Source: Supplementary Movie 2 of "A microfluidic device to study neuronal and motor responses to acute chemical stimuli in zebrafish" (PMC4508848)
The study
The authors build an open microfluidic chip that delivers brief chemical pulses to the face of an agarose-held zebrafish larva, for use with brain calcium imaging and tail recording.

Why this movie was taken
It is part of the flow characterisation of the chip. A larva (labelled 9 d.p.f.) lies on a slider with an array of tiny holes (100 µm in diameter), its mouth facing the delivery outlet shared by two stimulus channels (about 100 µm wide). Buffer flows continuously around the face. Both channels hold a dye solution that absorbs light (the Methods describe an infrared dye under 850 nm light); no neural activity is shown. Microvalve 1 is switched for 50 ms at 100, 500 and 900 ms, microvalve 2 at 300, 700 and 1100 ms. Left: camera view; right: clock in ms and microvalve labels (cyan 1, green 2; text colours only). Recorded at 500 Hz, shown 40x slowed. No scale bar. Credits end the file.

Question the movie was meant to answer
Where does the dye from each channel go when the valves are switched, and how does its timing at the face relate to the valves?

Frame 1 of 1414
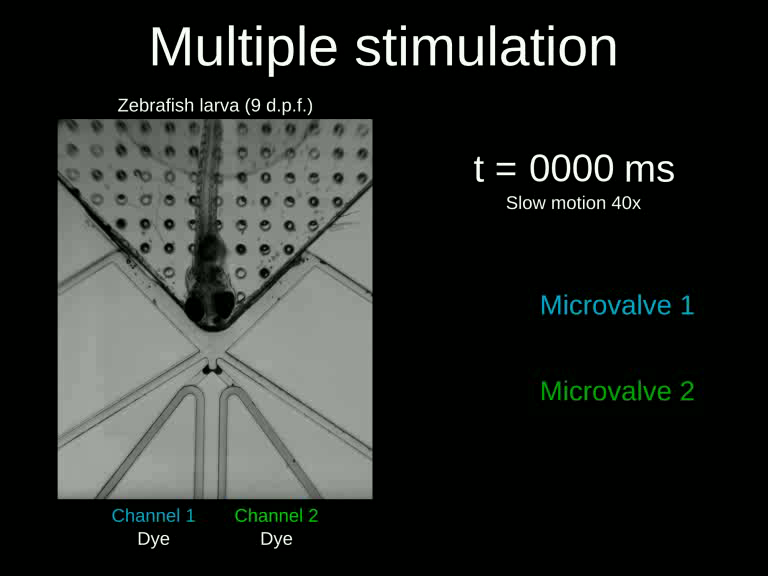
A 9-day-old zebrafish larva is held with its face at the tip of the slider, where the chip can deliver chemicals to its sense organs. From other work, larvae of this age smell through paired olfactory pits in front of the eyes. They also have taste buds around the mouth, solitary chemosensory cells in the skin and trigeminal endings that detect irritants. These cells are not resolved here; the densely pigmented eyes mark the head, and the trunk and tail run back over the perforated slider.

All these receptors sample the water touching the face, so its composition sets when a stimulus begins and ends. Larval swim bouts typically last a few hundred milliseconds, so relating a response to its cause requires knowing the arrival time to within tens of milliseconds. The movie will test this with absorbing dye standing in for an odour or irritant, as 50 ms valve switches alternate between the two channels.

At 0 ms, before any switch, the larva is in its unstimulated state. The two looped delivery channels look darker than their surroundings, consistent with dye filling them, while the water between outlet and mouth is clear. Buffer flow is probably keeping the face dye-free, although a still frame cannot show flow.

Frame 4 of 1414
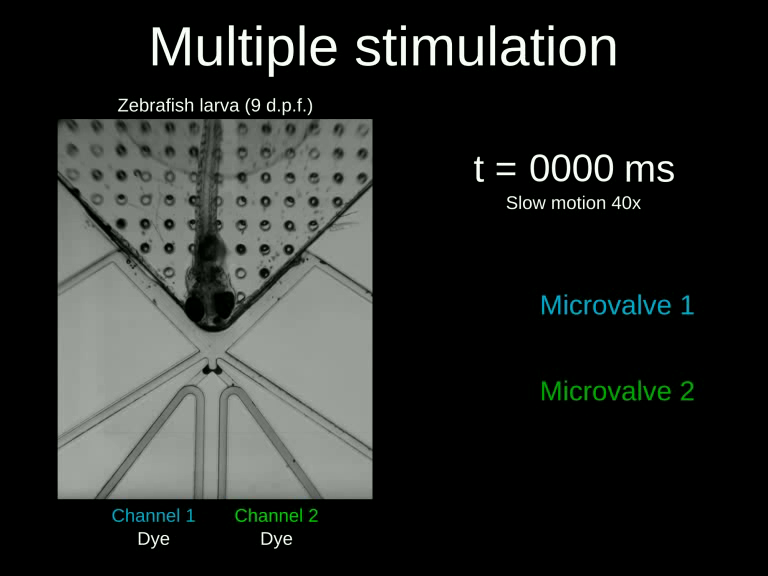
The larva remains unstimulated: its face, eyes and trunk have not moved, and no dye has reached the water in front of the mouth. The clock still reads 0 ms, so almost no real time has passed. This stillness therefore says little about whether the animal is quiet or simply held by the agarose.

The short branches joining the two dye loops to the outlet look as pale as the buffer, so the dye seems to be held back before the outlet. Probably buffer enters these branches and carries dye away through the loops until a valve switches, although no flow can be seen directly. For the larva, this would keep its chemosensory cells in clean water between pulses and prevent slow leakage from adapting them before the stimulus. It also means that each pulse must cross this short dead space, adding some delay between valve switch and arrival at the face.

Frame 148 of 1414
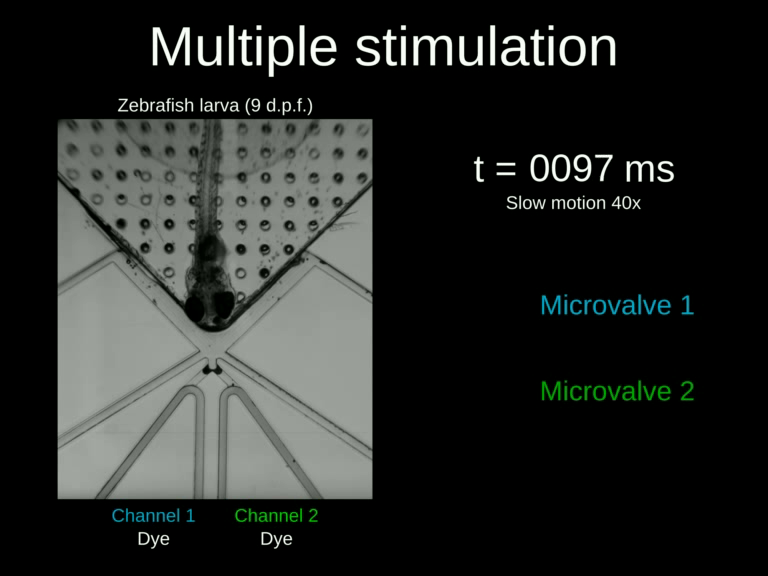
The larva's face stays in dye-free water through almost the whole baseline. The clock has run to 97 ms, just before microvalve 1 is due to switch, and no dye has entered the branches or the water in front of the mouth. Dye leaking out with the flow would probably have shown by now, which supports the idea that it is held back before the outlet. Diffusion is a weaker test, because a small dye molecule typically spreads only about 10 µm in a tenth of a second.

The larva's apparent stillness tells us nothing about whether it is quiet. From about 10 ms its head, trunk and the slider around them do not change at all, while the water and channels beside them do, so this part of the picture is probably a held image. Only the front of the face and the water touching it can be followed.

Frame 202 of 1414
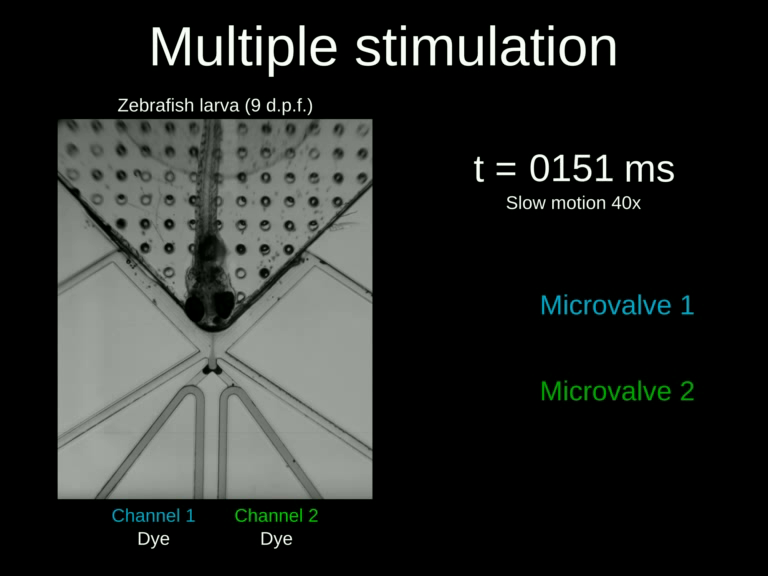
The larva now receives its first chemical pulse: dye from channel 1 runs as a thin, dark stream along the midline from the outlet to the snout. Microvalve 1 switches at about 100 ms and the dye loop answers within a few milliseconds, as the limb draining it darkens, so the valve itself adds little delay. Dye fills the outlet by about 125 ms and is established at the snout by about 136 ms. Most of the lag of roughly 35 ms is therefore travel through the dead space proposed earlier. The last quarter-millimetre takes less than 10 ms, so flow must carry the dye.

Buffer from both sides probably squeezes the stream, which narrows to about half the outlet's width, roughly 40 µm. The mouth region meets it first. By 145–151 ms a fainter film has spread about equally to both sides of the snout, so dye passes across the front of the face, although the olfactory pits are not resolved. Some dye also enters the branch and draining limb of idle channel 2, which suggests that this channel keeps drawing in fluid from the outlet. At 151 ms the valve has just switched back while dye still bathes the face.

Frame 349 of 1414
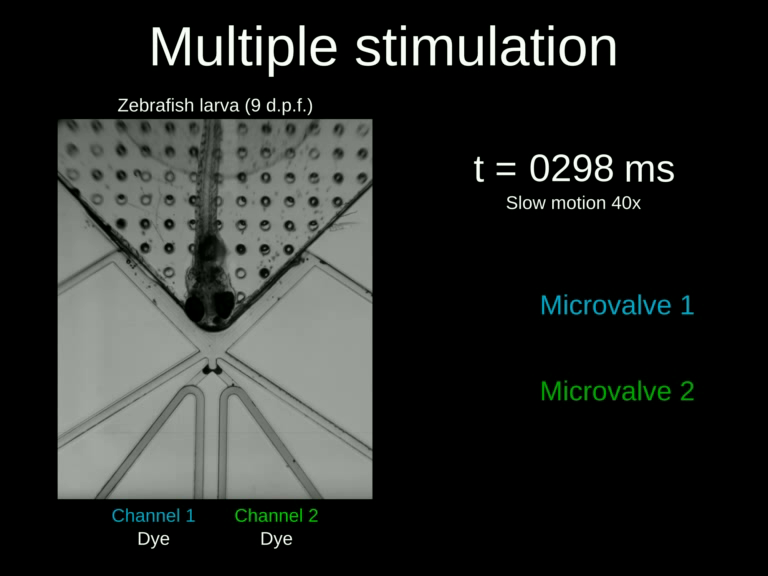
The larva's face is back in clean water, and its first exposure was much shorter than the command. The dye at the snout falls to half by about 157 ms, only 7 ms after the valve switches back, and little more than a faint trace is left by 175 ms. Because dye took about 35 ms to arrive but is lost so quickly, the mouth region was strongly exposed for only about 21 ms of the 50 ms command.

The stream thins in the gap before the outlet itself clears. The dye is therefore cut off at the outlet, probably because the branches resume drawing fluid back while the side buffer closes over the stream. The dye already released slides back along both edges of the slider tip toward the two side channels, so the skin on both flanks of the face meets a weaker, later pulse. A thin film could still linger at the skin or in the olfactory pits.

Channel 2's turn comes next, with the face close to baseline. The larva's picture stays frozen, so no reaction can be judged. In the same study, larvae with freed tails answer 300 ms acid pulses only about half a second after onset, longer than the gap between pulses here.

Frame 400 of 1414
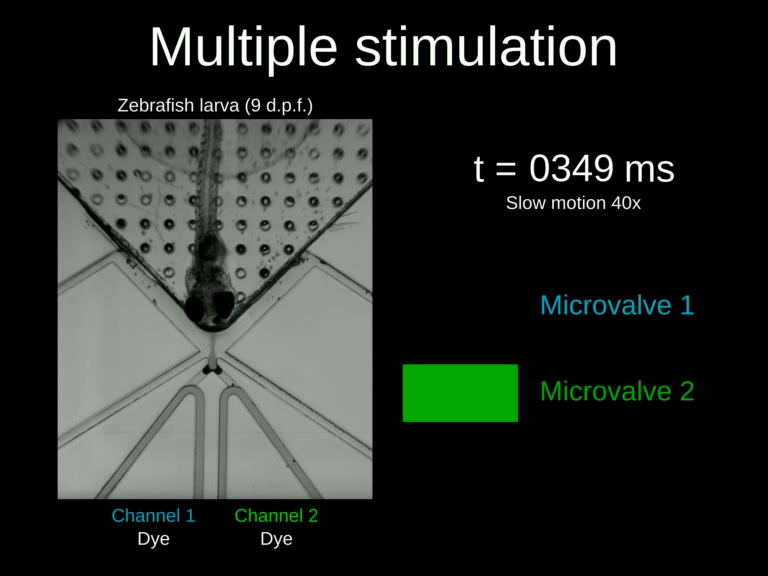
The larva now receives its second pulse, this time from channel 2. Microvalve 2 is on by 301 ms and its draining limb darkens within about 5 ms, the water at the face is still clear at 316 ms, and dye emerges from the outlet at about 328–331 ms. By 337–340 ms it forms a thin stream to the snout, which persists at 349 ms. Arrival about 37 ms after the command is close to channel 1's, so the two paths probably have similar dead space.

Both channels reach the same midline part of the face. With two different chemicals, the same mouth-region receptors could therefore be compared, with little confounding by place or timing. Away from the face the two are less separate: channel 2's dye also darkens the branch and draining limb of idle channel 1, so part of the pulse is drawn into the other channel's drain before it reaches the larva. Clean water between pulses need not mean rested neurons either, since olfactory responses may outlast a brief odour, so responses to real odours 200 ms apart could overlap.

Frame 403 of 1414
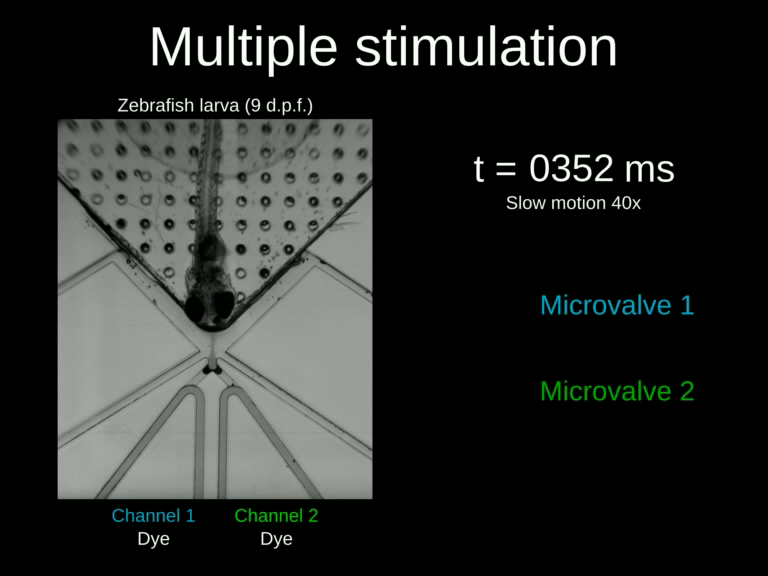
The larva's mouth region is still in the second pulse, although microvalve 2 has just switched back, but the delivery is already weakening. The valve marker is on at 349 ms and off at 352 ms, and the stream from outlet to snout has begun to fade while the outlet itself is still full of dye. At the snout the dye is down by roughly a tenth to a sixth.

The face therefore does not have to wait for clean water to cross the whole dead space. The supply seems to be cut at the outlet, as in the first pulse, so clean buffer has only about a quarter-millimetre to travel. For receptors at the mouth, the start of a pulse lags the valve much more than the end does, which shortens the stimulus.

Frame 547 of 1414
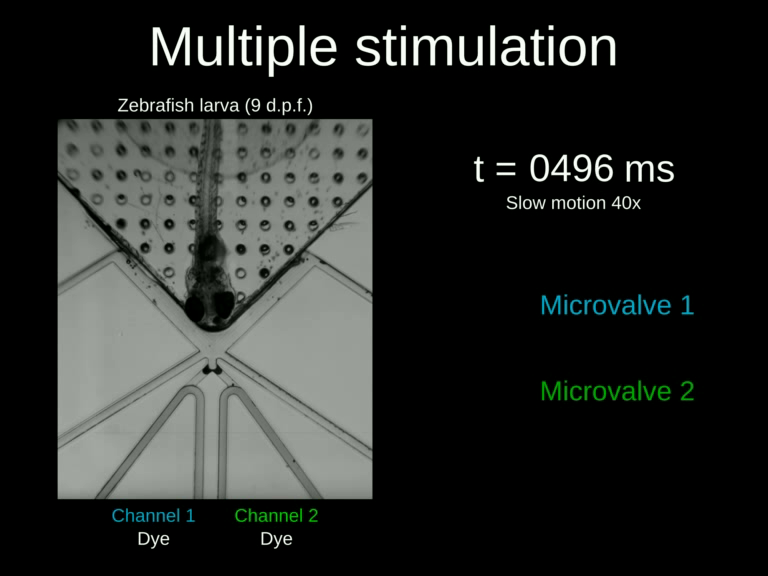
The larva's mouth region is back in clean water, so channel 2 also gave it a brief exposure rather than a lasting change in its surroundings. Dye at the snout falls to half by about 358 ms, is down to about a tenth by 376 ms, and leaves only a faint trace through 496 ms. The strong exposure therefore lasted about 22 ms, less than half the commanded 50 ms and almost the same as channel 1's. Buffer washes both paths out equally well, giving the receptors a clean gap of at least 120 ms before channel 1 fires again.

The outgoing dye again runs back along both edges of the slider tip. Larval zebrafish have lateral-line hair cells on the head that sense water movement, so each switch could also act as a touch-like cue. The frozen picture of the body cannot show whether the larva reacted to one.

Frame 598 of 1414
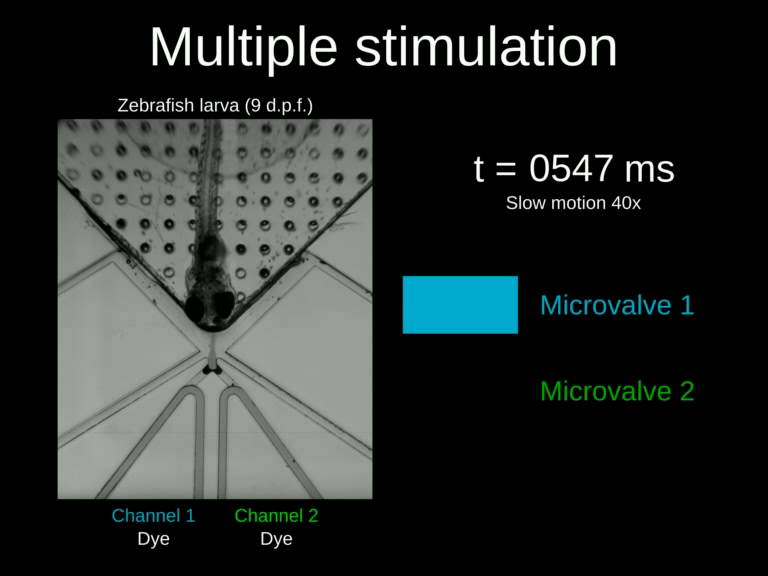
The larva's mouth region now gets its third pulse, channel 1's second, and its onset closely matches the first. Microvalve 1 is on by about 500 ms, the water is still clear at 514 ms, the tip of a thin stream nears the snout at 529 ms, and dye is established there by about 533 ms. Arrival about 33 ms after the command is within about 3 ms of the first pulse. With real odours, such consistency would let neuronal responses be averaged across pulses, and a weaker later response could be put down to adaptation rather than to late delivery.

Dye at the snout rises over roughly 10 ms rather than as an instant step, perhaps because the fastest fluid, at the channel centre, brings dye first. The stream is broadest at the outlet and narrows toward the face, which supports squeezing by buffer from both sides. By 547 ms a weaker film again spreads to both sides of the snout.

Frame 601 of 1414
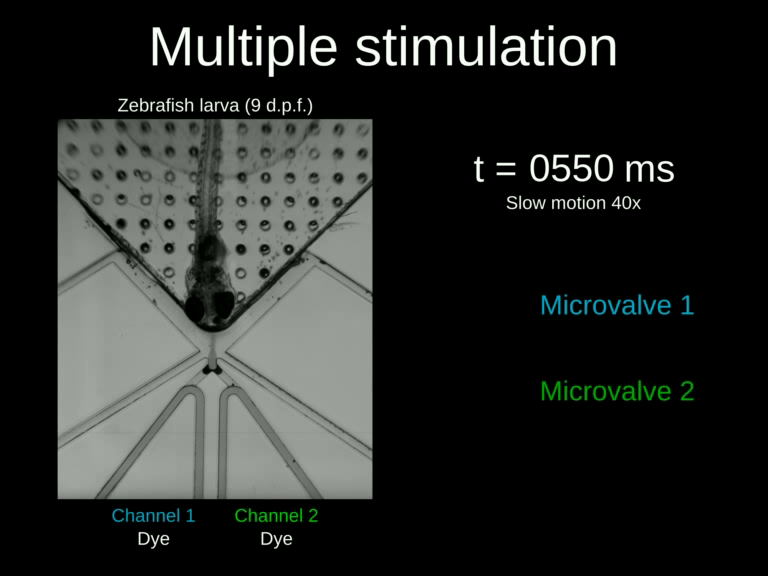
The larva's mouth region is still fully exposed to the third pulse, although microvalve 1 has just switched back: its marker is on at 547 ms and off at 550 ms, while the dye stream from outlet to snout is, if anything, slightly darker. At channel 2's switch-off the stream had already begun to fade at this stage, so this pulse is ending a little later after its command.

Dye has been strong at the snout since about 533 ms, so the mouth receptors have had about 17 ms of exposure. If clearance follows the earlier pulses, most of the dye should be gone within about 25 ms.

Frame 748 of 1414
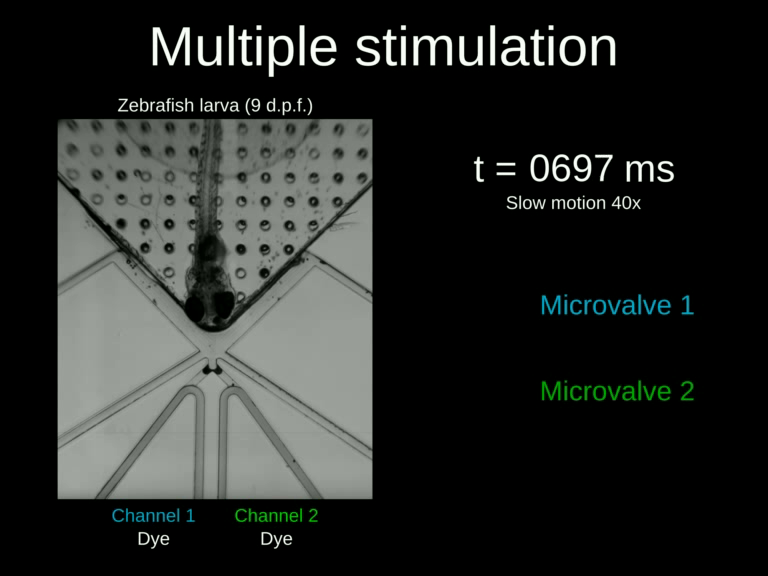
The larva's mouth region has returned to nearly clean water for the third time, but this exposure was longer than the first two. The stream stays at full strength until about 559 ms, and dye at the snout falls to half only at about 568 ms, some 18 ms after the switch-back. The strong exposure therefore lasted about 35 ms, against about 21–22 ms for the earlier pulses. The onset was not delayed, so the difference lies in the shut-off, perhaps a slower valve return. With a real odour, such a change in dose could be mistaken for a change in neural sensitivity.

The dye leaves along both edges of the slider tip. A faint darkening, around a tenth of the pulse's depth, remains on the midline and at the snout through 697 ms, so a trace of dye may persist, although image compression could leave a similar ghost. Receptors still have over 120 ms of near-clean water in which to release bound molecules.

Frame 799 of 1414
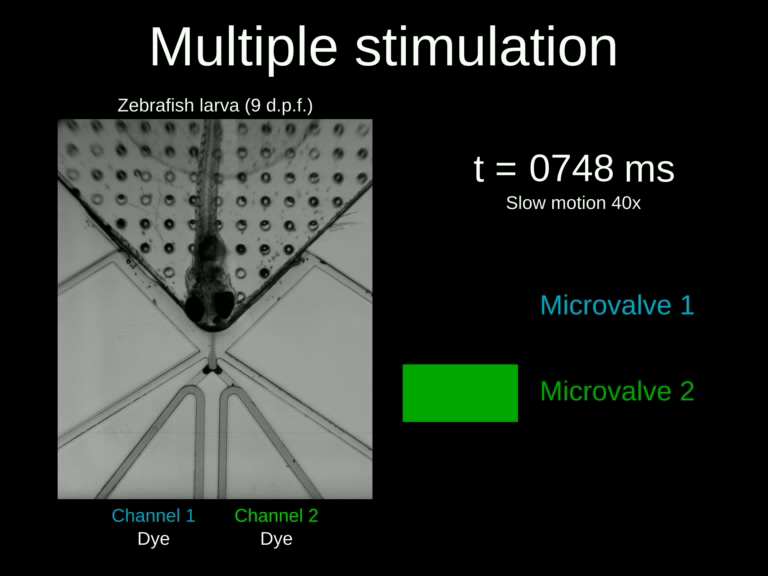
The larva's mouth region receives its fourth pulse, and channel 2's second delivery repeats its first. Microvalve 2 is on by 700 ms, but the water in front of the snout is still clear at 715 ms. Dye has filled the outlet at about 730 ms, then forms a thin midline stream to the snout by 739 ms. It is still there at 748 ms, with the valve on. Arrival about 38 ms after the command matches the 300 ms pulse, so the path appears to have a stable delay. Channel 2 may run a few milliseconds later than channel 1, although the difference is close to the spacing of the frames compared.

Such a difference would hardly matter to the brain recordings: in other work, olfactory transduction takes tens to hundreds of milliseconds, and calcium indicators are usually slower still. Part of this pulse again enters channel 1's branch and drain before reaching the face.

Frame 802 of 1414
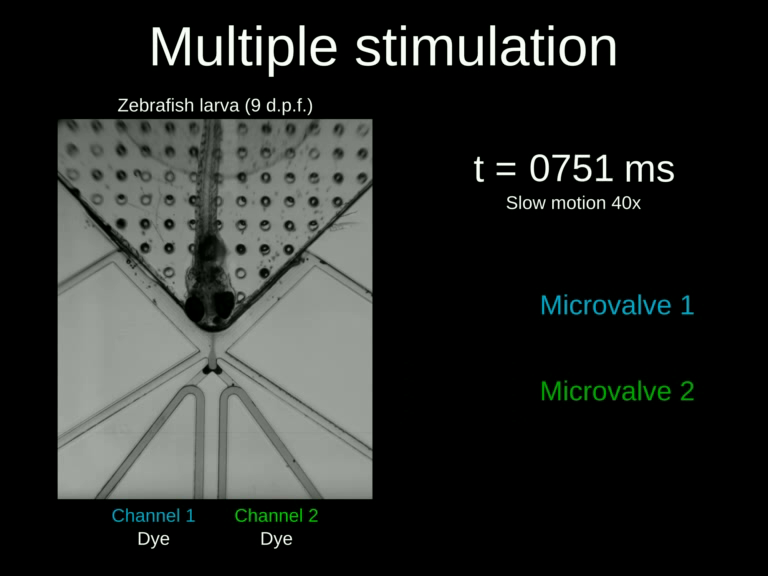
The larva's mouth region stays in the fourth pulse even though microvalve 2 has just switched back: its marker is on at 748 ms and off at 751 ms, while the thin dye stream still reaches the snout. The stream is just starting to weaken in the gap, but dye at the snout itself is at its peak. All four switch-offs have now come with dye at the face, two from each channel.

Dye has been strong at the snout since about 738 ms, so the mouth receptors have had about 13 ms of exposure. If the supply is cut at the outlet as before, less than a further 20 ms of strong exposure should remain.

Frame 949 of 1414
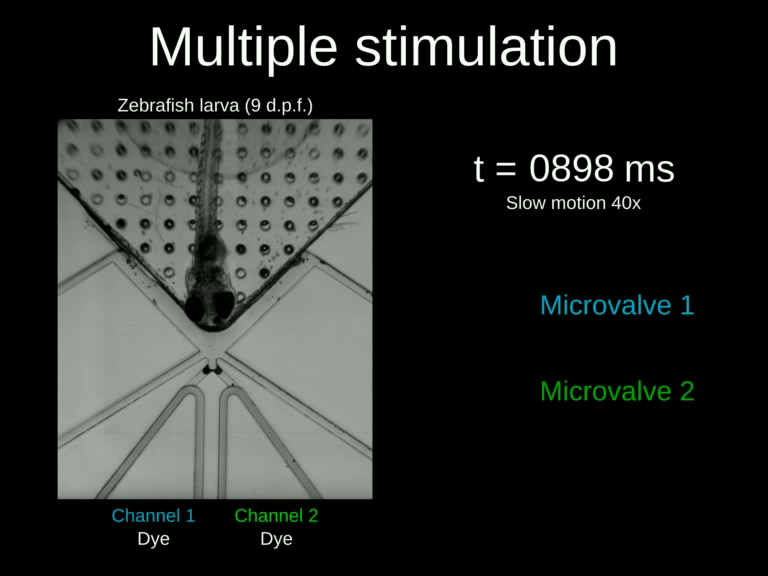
The larva's mouth region is back in clean water after its fourth exposure. Dye at the snout falls to half by about 763 ms, some 12 ms after the switch-back, is weak by 775 ms, and leaves only a faint trace through 898 ms. The strong exposure lasted about 25 ms, half the commanded 50 ms. Dilute leading and trailing edges absorb little light, so receptors that respond to low concentrations, as for a potent odour, might be active somewhat longer.

After four pulses from two sources, the water beside the stream is as clear as at the start, while the dye's path to the snout stays very slightly darker, which could be a trace of dye or a compression ghost. Water inside the mouth or olfactory pits may exchange on its own schedule: in other work, beating cilia in the larval nose pits pump fluid (PMC9940908), which this view cannot show.

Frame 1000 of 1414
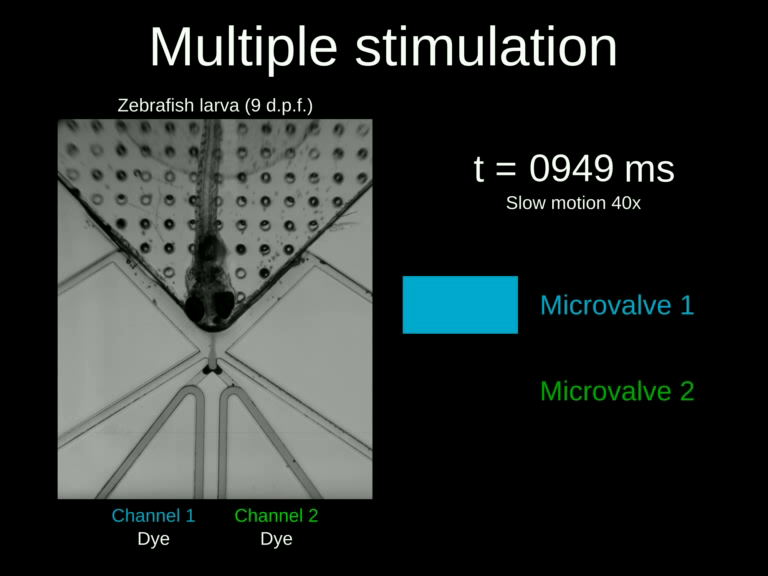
The larva's mouth region receives its fifth pulse, channel 1's third, with nearly the same onset as before. Microvalve 1 is on by about 900 ms and the water in front of the snout is still clear at 916 ms. Dye is filling the outlet at 925 ms, and a thin midline stream is established at the snout by about 934 ms. Channel 1 has now arrived 33–36 ms after its command three times and channel 2 about 37–38 ms twice, so channel 2 may be slightly later, but by no more than the spacing of the frames.

Dye at the snout rises over about 10 ms and is near its plateau by 943 ms, so receptors again meet a short ramp. The stream stays straight up to the snout, then splits into weaker films on both sides. Larvae of this age can pump water through the mouth to ventilate the gills, but any such suction here is too weak to visibly bend the delivery.

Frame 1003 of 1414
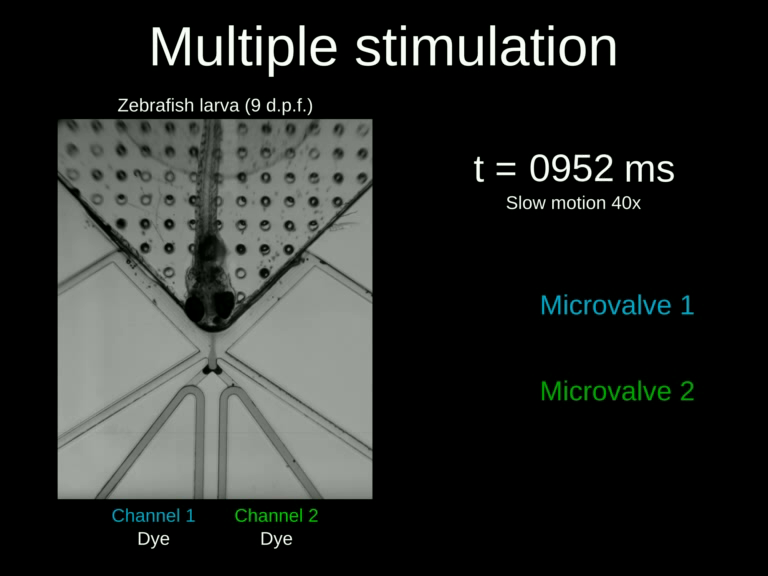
The larva's mouth region is still exposed to the fifth pulse just after microvalve 1 switches back. The valve marker is on at 949 ms and off at 952 ms, yet the dye stream still runs from the outlet to the snout. All five switch-offs have now come with dye at the face. Dye has been strong there since about 934 ms, so the receptors have had about 18 ms of exposure, and most of it should be cleared by about 975 ms if this pulse follows the earlier ones.

The stream has not visibly bent, widened or thinned across the switch. Channel 2's first pulse was already fading at this stage, so channel 1's shut-off may act a few milliseconds later. A smooth, straight stream also argues against a large jolt in the flow at the face, although lateral-line and touch-sensitive cells could detect changes too small to see here.

